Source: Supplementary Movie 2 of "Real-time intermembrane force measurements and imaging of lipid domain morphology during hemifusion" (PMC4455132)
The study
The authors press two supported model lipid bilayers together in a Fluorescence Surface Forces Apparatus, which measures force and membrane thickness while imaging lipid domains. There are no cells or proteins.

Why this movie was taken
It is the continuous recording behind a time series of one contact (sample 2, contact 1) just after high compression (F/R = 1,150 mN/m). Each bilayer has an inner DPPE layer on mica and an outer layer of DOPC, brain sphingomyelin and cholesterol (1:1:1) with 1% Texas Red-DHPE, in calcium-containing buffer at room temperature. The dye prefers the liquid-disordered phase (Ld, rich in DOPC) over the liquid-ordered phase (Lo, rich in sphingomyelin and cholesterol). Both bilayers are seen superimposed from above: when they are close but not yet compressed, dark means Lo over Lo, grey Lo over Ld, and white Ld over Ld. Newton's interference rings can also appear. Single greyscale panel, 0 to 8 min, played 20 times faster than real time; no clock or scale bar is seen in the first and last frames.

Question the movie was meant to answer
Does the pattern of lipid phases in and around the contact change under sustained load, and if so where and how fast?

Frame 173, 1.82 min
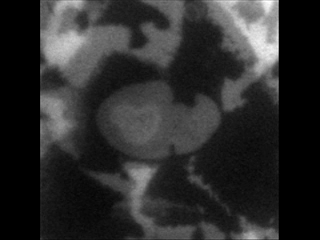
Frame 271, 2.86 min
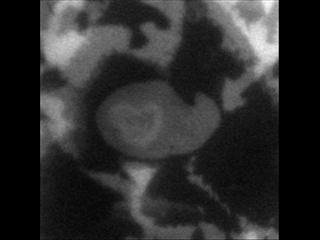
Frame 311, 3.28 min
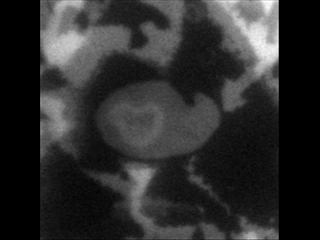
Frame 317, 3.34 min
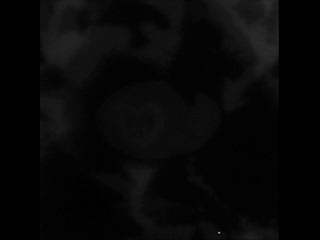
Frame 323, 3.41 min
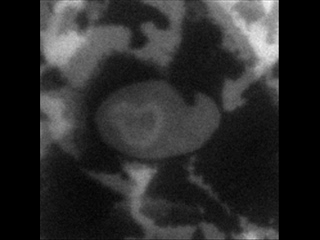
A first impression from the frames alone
Two nested fronts travel together: a bright zone advances into the collar while a dim zone of fixed brightness grows inside it. Seen: at the start the patch has a uniform bright core in a dim collar. From about 1-2 min its middle dims, so the old core becomes a band whose outer and inner edges both move outward. The dim zone levels off at about three-quarters of the lobe's signal yet keeps growing to the end, and the band width looks roughly constant. Dye simply draining away should keep lowering the centre, and diffusive pile-up ahead of a front should broaden. Inference: this resembles a two-step change between membrane states (for example squeezed, then thinned or hemifused), with displaced dye or an optical effect marking the band. Established: one or two bilayer thicknesses are small compared with a visible interference fringe, so lipid thinning alone should not easily give a bright-dark pair, although mica or glue deformation could.

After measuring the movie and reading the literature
Fusing membranes: a bright ring moves outward
In one contact between two pressed lipid membranes, the bright ring around the half-fused centre is not only what remains of the first bright patch: its outer edge moves outward at nearly the speed of the fused zone behind it, perhaps because displaced fluid lipid is pushed ahead.

Two lipid bilayers pressed together can half-fuse: the facing layers are squeezed aside and the double membrane thins. In this movie a bright patch, where fluid (Ld) membrane faces fluid membrane, sits in a grey collar. The first reader saw its centre dim and the remaining bright band march outward, both edges together, and suggested a two-step membrane change.

What cannot be tested comes first. No thickness map, second wavelength or second dye exists for this contact, and it is one event. Cause is therefore inference.

The observation holds. Drift is at most 0.35 px and outside regions keep their brightness. The centre falls from 82 to 41 units by 4.7 min and then stays at 41-43 while the dim zone grows. Over the measurable 230 degrees, the two edges agree in speed within 25% on 32 of 42 rays, and fast directions are fast for both (r=0.75). The band is about 9-12 px wide, only roughly constant. The west is not measurable.

The inner edge is very probably hemifusion. The authors label the dark spot so, call its surround an Ld-Ld rim and plot its growth. They do not mention that the rim's outer edge travels. It cannot be just the remainder of the first patch, because the eastern radius doubles.

The outer area fits the first patch plus 1.2-1.6 times the fused area. The intercept, 768 px2, is close to the 790 measured in the first frames, whereas a constant-width band would give 419-474. The fused zone settles at half the core signal, as if one of two dyed layers had left. One reading is that displaced lipid pushes the fluid patch into the collar.

Several measurements speak against that as the only driver. The outer area grows by 75-145 px2/min before an inner edge is visible and by 120 when it appears, so there is no acceleration. Band area rises 1.3-fold, twofold in the east, and sector dye falls 16%. The authors caption the movie as slow replacement of Lo by Ld, which could proceed alone. A mixture of both fits best, but that split is post hoc.

The two-transition idea fares less well: the thickness movie shows one step without a plateau, in another, dye-free sample. The second fluorescence movie shows a bright crest ahead of the dim front in 3 of 4 lines, but no separate outer edge, so the full pattern repeats in 0 of 1. Later panels show the fused zone dimmer, so fixed brightness is temporary.

Hemifusing giant vesicles also show fluid dye entering ordered membrane at about half intensity. This is a modest unreported detail of a reported process.

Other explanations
1. Independent Lo-to-Ld replacement under load, with hemifusion merely following (about 0.3). For: early outer motion with no acceleration; the authors caption the movie 'slow replacement of Lo phase to Ld phase'; the bright patch grew during loading in Fig. 5. Against: ray-by-ray speed match, though a shared pressure field or direction-dependent mobility could also give it.
2. Rim simply the unfused remainder of the first patch (<0.05): eastern outer radius doubles.
3. Two membrane transitions, the reader's inference (about 0.1). Movie 1 shows one broad step without a plateau (10% at 60 frames before, 86% at 60 after its midpoint). Different sample, not decisive. If the outer edge is a phase boundary it is a transition in composition, not thickness.
4. Interference or mica/glue deformation (<0.05): domain-like outline and about 2:1 levels; no second wavelength to test it.
5. Bleaching, drift, scaling (<0.02): a check.
6. Dye wave or self-quenching instead of a phase boundary (about 0.1, overlapping 1): edge stays sharp; the paper argues against thick pile-up at the late rim.

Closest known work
Nearest: PMC4455132 (source, opened): same contact; dark hemifused zone with Ld-Ld rim, its growth, and Lo-to-Ld replacement. Left as new: the rim's outer edge travels, matching the inner front's speed by direction; half-level plateau; area relation.
PMC10257014 (opened, passages): in hemifused Ld/Lo giant vesicles, Ld dye enters the Lo vesicle at about 50% (about 70% at a presumed expanded diaphragm). Same: Ld lipid invading a formerly Lo membrane during hemifusion. Differs: free vesicles, no compression, no ring ahead of a thinning front.
PMC9860714 (opened, passages): bulk fusion assay of ternary vesicles; no front.
PMC7615193, PMC11365115, PMC5374201: search listings only, not opened. Searches 22-24, 29-31, 35, 36 found nothing closer; open papers, titles and abstracts only.

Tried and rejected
Peak-based outer edge before 2 min locked onto noise; replaced by backward tracking. Excess-dye integral returned NaN; redone (net excess steady about 10% to 6 min, then up about 50%), but its baseline slopes and drops, so it is not used as evidence. Threshold area of the dim zone leaked into the collar, discarded. West edges discarded. Strict constant width and strict band-area conservation (slope 1, rms 92 px2) both fit worse than the free line (29), which has one more parameter. Movie 1 cannot be aligned to Movie 2.

